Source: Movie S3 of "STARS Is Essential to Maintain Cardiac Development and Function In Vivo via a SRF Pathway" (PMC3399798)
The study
The authors inject one-cell zebrafish embryos (AB strain) with a morpholino that blocks translation of zebrafish STARS (zSTARS), an actin-binding protein that can stimulate transcription dependent on serum response factor (SRF). They then examine heart shape and beating.

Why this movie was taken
It is one of three movies of ventricular function; the others show a control five-mismatch morpholino and the zSTARS morpholino alone. This embryo received the zSTARS morpholino (400 µM) together with mRNA encoding zebrafish SRF (zsrf, 100 ng/µL). It is a single greyscale view from high-speed video microscopy of the heart region of a living embryo; no fluorescent marker is described. The exact age is not given for this movie; embryos elsewhere in the paper are about 48–56 h after fertilization. No clock or scale bar is visible, and the frame rate is not stated. Many frames in the file are repeats (about 119 of 592 are distinct).

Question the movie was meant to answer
How does the ventricle beat, and how large is it when filled and when contracted, in an embryo given both the zSTARS morpholino and zsrf mRNA?

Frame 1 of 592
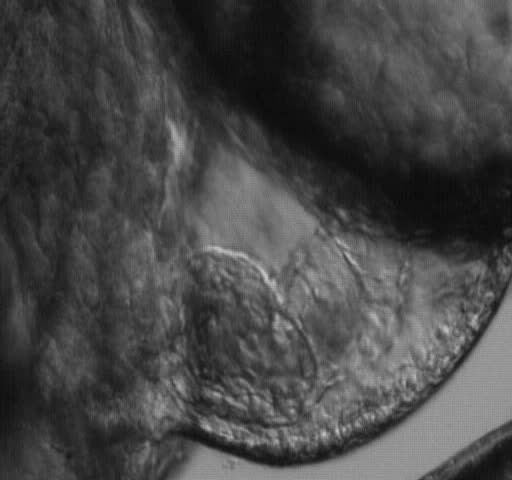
This is the two-chambered heart of a zebrafish embryo, hanging in its fluid-filled pericardial cavity between the head and the yolk. At this stage each chamber is normally a thin sleeve of cardiomyocytes lined by endocardium. Blood enters the atrium from the yolk side, passes through the atrioventricular canal into the ventricle, and is ejected toward the outflow tract. Each beat depends on a calcium rise that lets myosin pull on actin in the sarcomeres, so pumping reflects how well the myocytes have built that machinery.

STARS binds actin and can stimulate SRF-dependent transcription, which in other muscle systems includes sarcomeric and cytoskeletal genes. With zSTARS translation blocked and zsrf supplied as mRNA, this embryo tests whether SRF can stand in downstream of the missing protein; judging that needs the companion movies.

The ventricle is probably the rounded, sharply outlined chamber nearest the head, and the paler, less defined chamber toward the yolk probably the atrium. The ventricle looks broad and rounded, with dark, granular contents that are probably blood and overlying wall, so it may be near filled. One frame cannot fix the phase of the beat. Clear pericardial fluid surrounds the heart, but without a control I cannot call it edema.

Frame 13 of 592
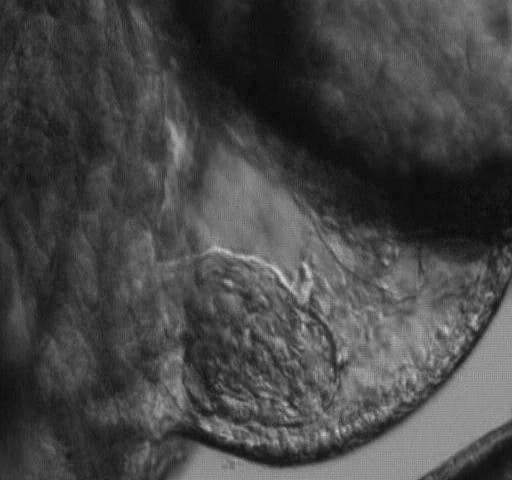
The atrium is finishing its contraction, pushing the last of its blood through the atrioventricular canal into the ventricle. Early in the interval the dark patch beside the canal, probably atrial blood, clears, the far atrial wall bows inward, and the ventricle's free wall bulges toward the atrium. The chamber becomes about an eighth wider and a tenth larger in projected area. This reciprocal change fits transfer between chambers. Later in the interval the area hardly changes while the walls on both sides move toward the atrium, so part of the free wall's advance is probably the heart swinging.

The ventricular myocytes are presumably relaxed here: with calcium cleared and cross-bridges released, their thin wall yields to the incoming blood. The wall where the two chambers meet stands up as a sharp fold only after the atrium has emptied, just as dark grains, probably blood cells, reappear on the atrium's yolk side. The fold therefore probably marks the atrium relaxing and starting to refill.

The ventricle began this interval already about nine-tenths as large in outline as it is now. Whether it has reached its fullest size depends on when the wall turns inward.

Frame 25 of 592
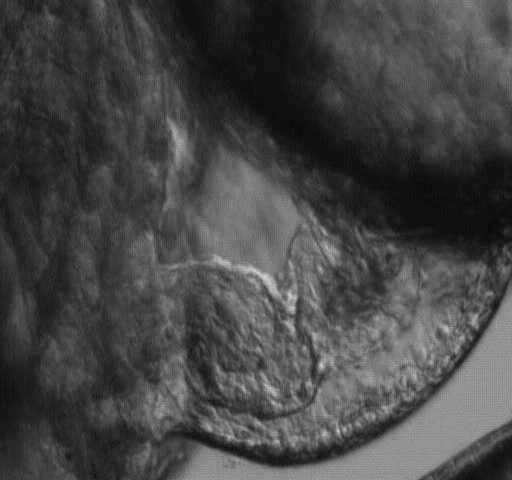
The ventricle has turned from filling to contracting. Its free wall pulls in from the atrial side, the wall along the pericardial floor lifts, and the chamber narrows by roughly 15% while staying rounded. In its myocytes, calcium has presumably risen and engaged myosin with actin after the usual delay at the atrioventricular canal. The previous frame therefore caught the ventricle at or very near its fullest in this beat, which settles the earlier question.

The atrium meanwhile relaxes and refills: dark, mottled material, probably blood, gathers on its yolk side, and its wall rises beside the atrioventricular fold into the clear pericardial space. The two chambers are thus still alternating in this embryo. Inflow from the yolk veins is the likeliest source, but single blood cells cannot be followed, so some backflow through the canal is not excluded.

Blood still seems to fill much of the ventricle, so this is probably not yet its smallest size.

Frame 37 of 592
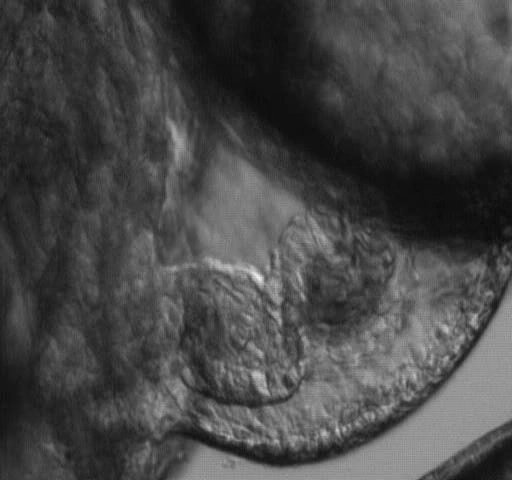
The ventricle is still contracting, but its inward movement is slowing. Its free wall draws further from the atrium and its floor lifts early in the interval; the floor then holds nearly still while the free wall and atrioventricular fold creep inward. Together, its length and width shrink by somewhat under a tenth each. As the myocytes shorten they should thicken, and the coarser folds now seen across the chamber fit wall and endocardium crowding around less blood, although a focal shift could sharpen them too.

A darker patch toward the presumed outflow side may be blood leaving, but ejection itself is not resolved. The chamber remains broad, so it has not emptied completely, and its smallest size is still unconfirmed.

The atrium keeps filling: its dark contents gather into a compact, rounded mass that then enlarges as the yolk-side wall bows outward. Its myocytes are therefore probably relaxed and yielding to venous inflow, storing blood for the next beat.

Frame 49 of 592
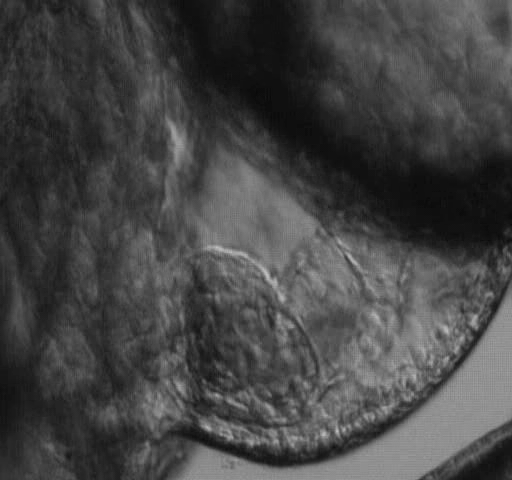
The heart has finished one ventricular contraction and begun the next filling stroke. At first the ventricle's projected area barely changes, but the atrium has probably started to contract: its dark, probably blood-filled mass leaves the yolk side, which pales, and crowds against the canal, while the ventricle's contents already darken a little. The atrium then empties abruptly: that mass shrinks to a faint patch near the canal and the far atrial wall draws inward. In the same step the ventricle lengthens by a little over a fifth and widens by about an eighth, its floor dropping and its free wall bulging toward the atrium.

This repeats the earlier reciprocal transfer, so atrial contraction drives much of the visible filling. The ventricular myocytes have presumably released their cross-bridges, letting the wall stretch; its coarse folds smooth into a taut outline, and its contents darken further as blood probably enters.

The ventricle was therefore at or near its smallest around the previous frame, with about two-thirds of its fullest projected area, suggesting appreciable residual volume. Whether that reflects incomplete rescue by zsrf cannot be judged from this embryo alone.

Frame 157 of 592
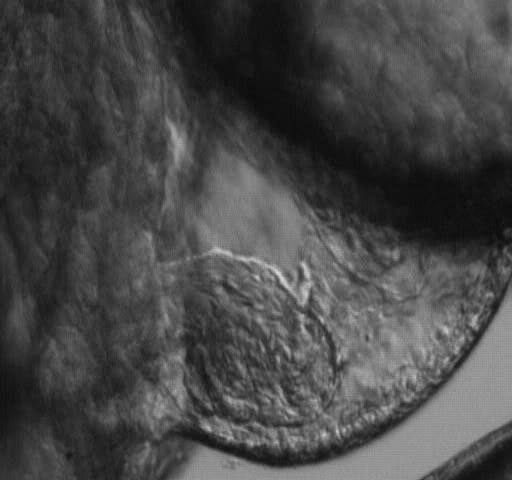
The heart repeats the same beat with little sign of change: after about two further cycles the ventricle is again at its fullest and the atrium largely emptied, matching the end-filling shape of the preceding beat. The consistent timing suggests that pacemaker firing and conduction through the atrioventricular canal are steady, with one ventricular contraction following each atrial one in the cycle followed here.

Within that beat, ventricular myocytes do most of their shortening early, then hold the chamber small while the atrium swells with dark contents, probably blood. As the atrium contracts and clears, the ventricle re-expands abruptly, then widens more slowly, as expected of relaxed muscle accepting atrial blood.

From fullest to smallest, the ventricle loses roughly a fifth of its width and a similar or slightly smaller share of its length. The sarcomeres therefore generate effective, repeated shortening, although rotation could bias this estimate and the rescue effect of zsrf still requires the companion movies.

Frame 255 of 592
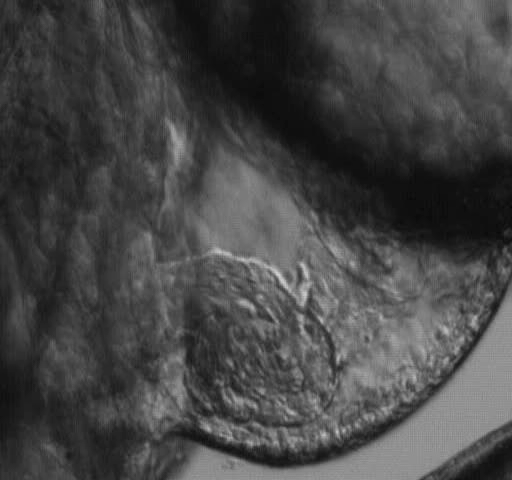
The embryo's heart is holding a steady beat: about two cycles on, the ventricle is again full, with nearly the same outline as before, so neither its filled size nor its rhythm has drifted visibly.

In the latest beat the ventricle again loses about a fifth of its width and slightly less of its length, so its projected area falls by roughly a third. If depth shrinks similarly, the ventricle may eject nearly half its volume, though rotation makes this uncertain. Dark grains, probably blood cells, already re-enter the atrium from the yolk side while the ventricle is still full, so atrial relaxation and venous pressure probably start the refilling. As the ventricle then shortens, the atrioventricular junction shifts into its former space while the atrium swells. The ventricular myocytes may therefore help draw in venous blood later in refilling, as in other hearts.

After abrupt refilling, the ventricle stays large while its smooth wall wrinkles and the atrioventricular fold stands up again. The atrium is probably relaxing and releasing its pull on the junction during the conduction delay, although early ventricular tension could also wrinkle the wall.

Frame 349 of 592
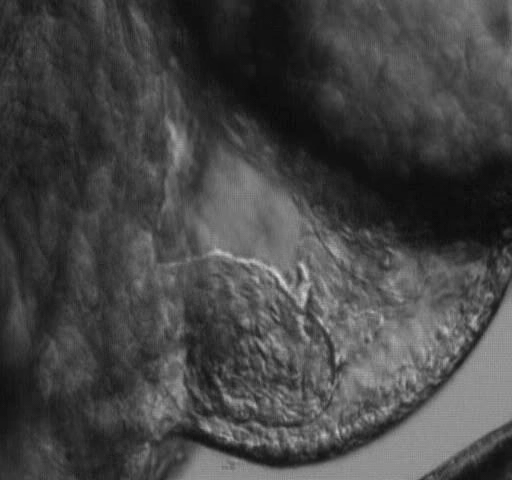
The heart is still in the same steady rhythm: about two beats on, the ventricle is again full, with its outline and atrioventricular fold almost exactly where they were. The myocytes therefore return to the same relaxed length each beat, with no visible dilation or weakening. The grainy pattern inside has rearranged while the wall has not, which supports reading much of it as mobile blood cells rather than fixed wall or trabeculae.

The latest beat adds a detail about the atrium. While the ventricle is still small, the dark atrial blood mass shifts away from the yolk and against the canal, then vanishes as the ventricle re-expands. This fits atrial contraction starting at the venous end, where the zebrafish pacemaker is known to lie, and sweeping blood toward the ventricle. Rocking of the whole heart could add to the shift. Ventricular shortening remains similar, so contraction appears reproducible, but how far zsrf accounts for that still needs the companion movies.

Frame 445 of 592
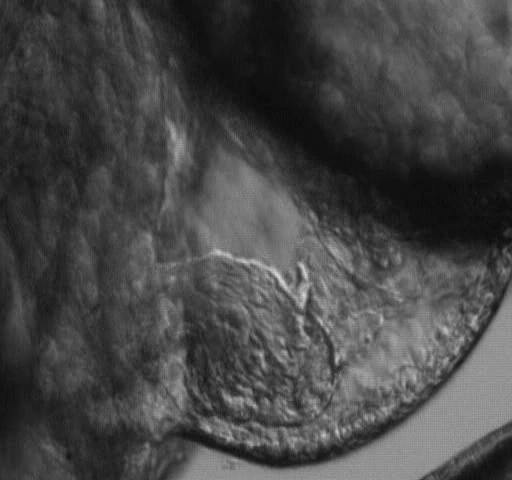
The heart is again at the end of ventricular filling about two beats later, with its ventricular outline, atrioventricular fold and emptied atrium almost unchanged. The relaxed size and rhythm are therefore holding, with no sign of progressive dilation or fatigue.

In the latest beat, the ventricle shortens over about half the cycle, fastest at first, then regains most of its width in a brief step as the atrium clears. That asymmetry fits myocytes shortening under load and then yielding to an atrial push. The ventricular contents also pale during contraction and darken on refilling, which supports real blood ejection rather than rocking alone, though wall thickening could alter the shading too.

Dark atrial contents again reappear toward the yolk before the ventricle has clearly shortened, and a paler zone remains beside the canal as it starts to. This favours venous inflow as the source of that early refilling. It does not exclude backflow later in the contraction, when dark contents also reach the canal side; in other zebrafish embryos flow through the canal reverses for over 30% of the cycle around 48 h, before valves form (PMC2773122). How much zsrf contributes remains unresolved here.

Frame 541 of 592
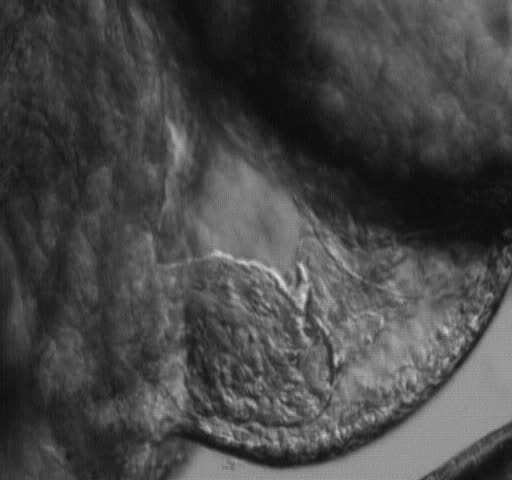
The heart is still repeating the same beat: about two cycles later the ventricle is again filled and the atrium nearly empty, with outline and atrioventricular fold almost superimposable on before. Its myocytes thus return to the same resting length, and across the sampled beats the ventricle neither dilates nor weakens.

This beat catches the transfer partway. The atrial blood mass lies against the junction while the ventricle is still narrow, yet the ventricle's interior has already darkened and its floor has begun to drop. Blood therefore probably enters before the chamber widens, stretching relaxed muscle from within, although heart rotation could contribute. The ventricle then rounds out quickly as the atrium clears.

Shortening again reaches about a fifth of width and slightly less of length, leaving a broad contracted chamber. With zsrf supplied, the ventricle contracts effectively and reproducibly; whether SRF restored that function can only be judged against the morpholino-only and control embryos.

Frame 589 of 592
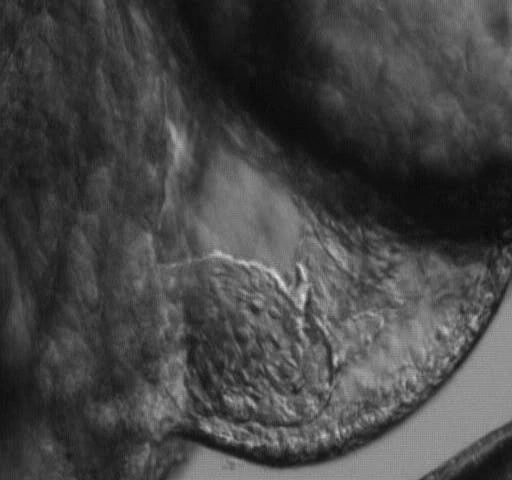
The heart completes one more beat and returns to a filled ventricle, with wall and atrioventricular fold nearly superimposable on the last beat. In the ventricle, the myocytes shorten through the first half of the cycle, leaving a small but still broad chamber beside a blood-laden atrium. Refilling again begins lengthwise: the floor drops while the chamber is still narrow and the atrial blood mass presses on the junction, then the ventricle rounds out quickly as that mass clears.

Dark grains, probably blood cells, are again re-entering the atrium from the yolk side although the ventricle has barely shortened. This supports atrial relaxation and venous pressure as the start of refilling, with ventricular shortening able to help only later.

Across the sampled beats, this zsrf-supplied embryo pumps regularly with stable filled and contracted sizes. This movie alone cannot say how much of that SRF restored.

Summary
The atrium collects venous blood from the yolk side, then contracts and pushes it through the atrioventricular canal into the relaxed ventricle. The ventricle begins to shorten a little under half a cycle after the atrium begins to contract, presumably as calcium lets myosin pull on sarcomeric actin.

The first beat shows the sequence: the end of filling (frames 1–13), ventricular contraction (13–37) while the atrium refills, then a shift of atrial blood against the canal and abrupt atrial emptying with ventricular re-expansion by frame 49. The movie holds about twelve such beats, one every 47–48 file frames. The ventricle shortens over roughly half of each cycle and regains its size in about a quarter. Filled outlines at frames 157, 255, 349, 445, 541 and 589 nearly coincide, so the myocytes return to a similar resting length without visible fatigue or dilation. All beats fit one constant period, but with only about eight truly different images per beat, small timing irregularities could be missed. Blood passage is inferred from shifting dark, granular contents; ejection through the outflow tract was not resolved.

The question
The movie answers this partly. The ventricle beats regularly, alternating with the atrium, and contracts effectively. From filled (frames 13, 157, 445) to contracted (frame 37 and just after), it loses about a fifth of its width and slightly less of its length, or roughly a third of its projected area. It stays broad when contracted, so it probably retains appreciable blood. Repeated wall and floor movement shows that the excursion is maintained.

Absolute size, heart rate and true ejection fraction cannot be obtained without scale, frame rate or depth. The two companion movies do not settle whether zsrf restored function. The morpholino-only embryo lies in a different orientation with its ventricle partly hidden, and the control ventricle has no clear outline. The control embryo's pericardial cavity is shallow, however, whereas this embryo's bulges around clear fluid, so some pericardial swelling may remain despite zsrf. With one embryo per condition, that is only a hint.

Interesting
1. The ventricle lengthens before it widens: by frame 49 it has recovered nearly all its length but only about half its width. Its wall may be less stiff along that axis, or the atrial jet may be aimed there. The sequence is fairly certain, the cause is not, and rotation could mimic it. Light-sheet imaging of labelled myocardium with blood-flow tracking would test this.

2. Dark grains re-enter the atrium from the yolk side before the ventricle has clearly shortened (frames 13, 207, 589). Atrial relaxation and venous pressure may start refilling. I am moderately confident. Later backflow is not excluded, since reversing flow through the canal is normal before valves form (PMC2773122). Fluorescent red cells filmed at the canal and venous inlet would show direction, and optogenetically silencing the ventricle would test its contribution.

3. The atrioventricular fold stands up and the ventricular wall wrinkles while the chamber is still large (frames 13, 157, 255, 445). This could mark atrial relaxation during the conduction delay, or early ventricular tension. The fold appears as the atrium starts to refill and before the ventricular outline shrinks, which leans toward atrial relaxation, but with low confidence. Calcium imaging combined with wall tracking, with controls for comparison, would distinguish them.

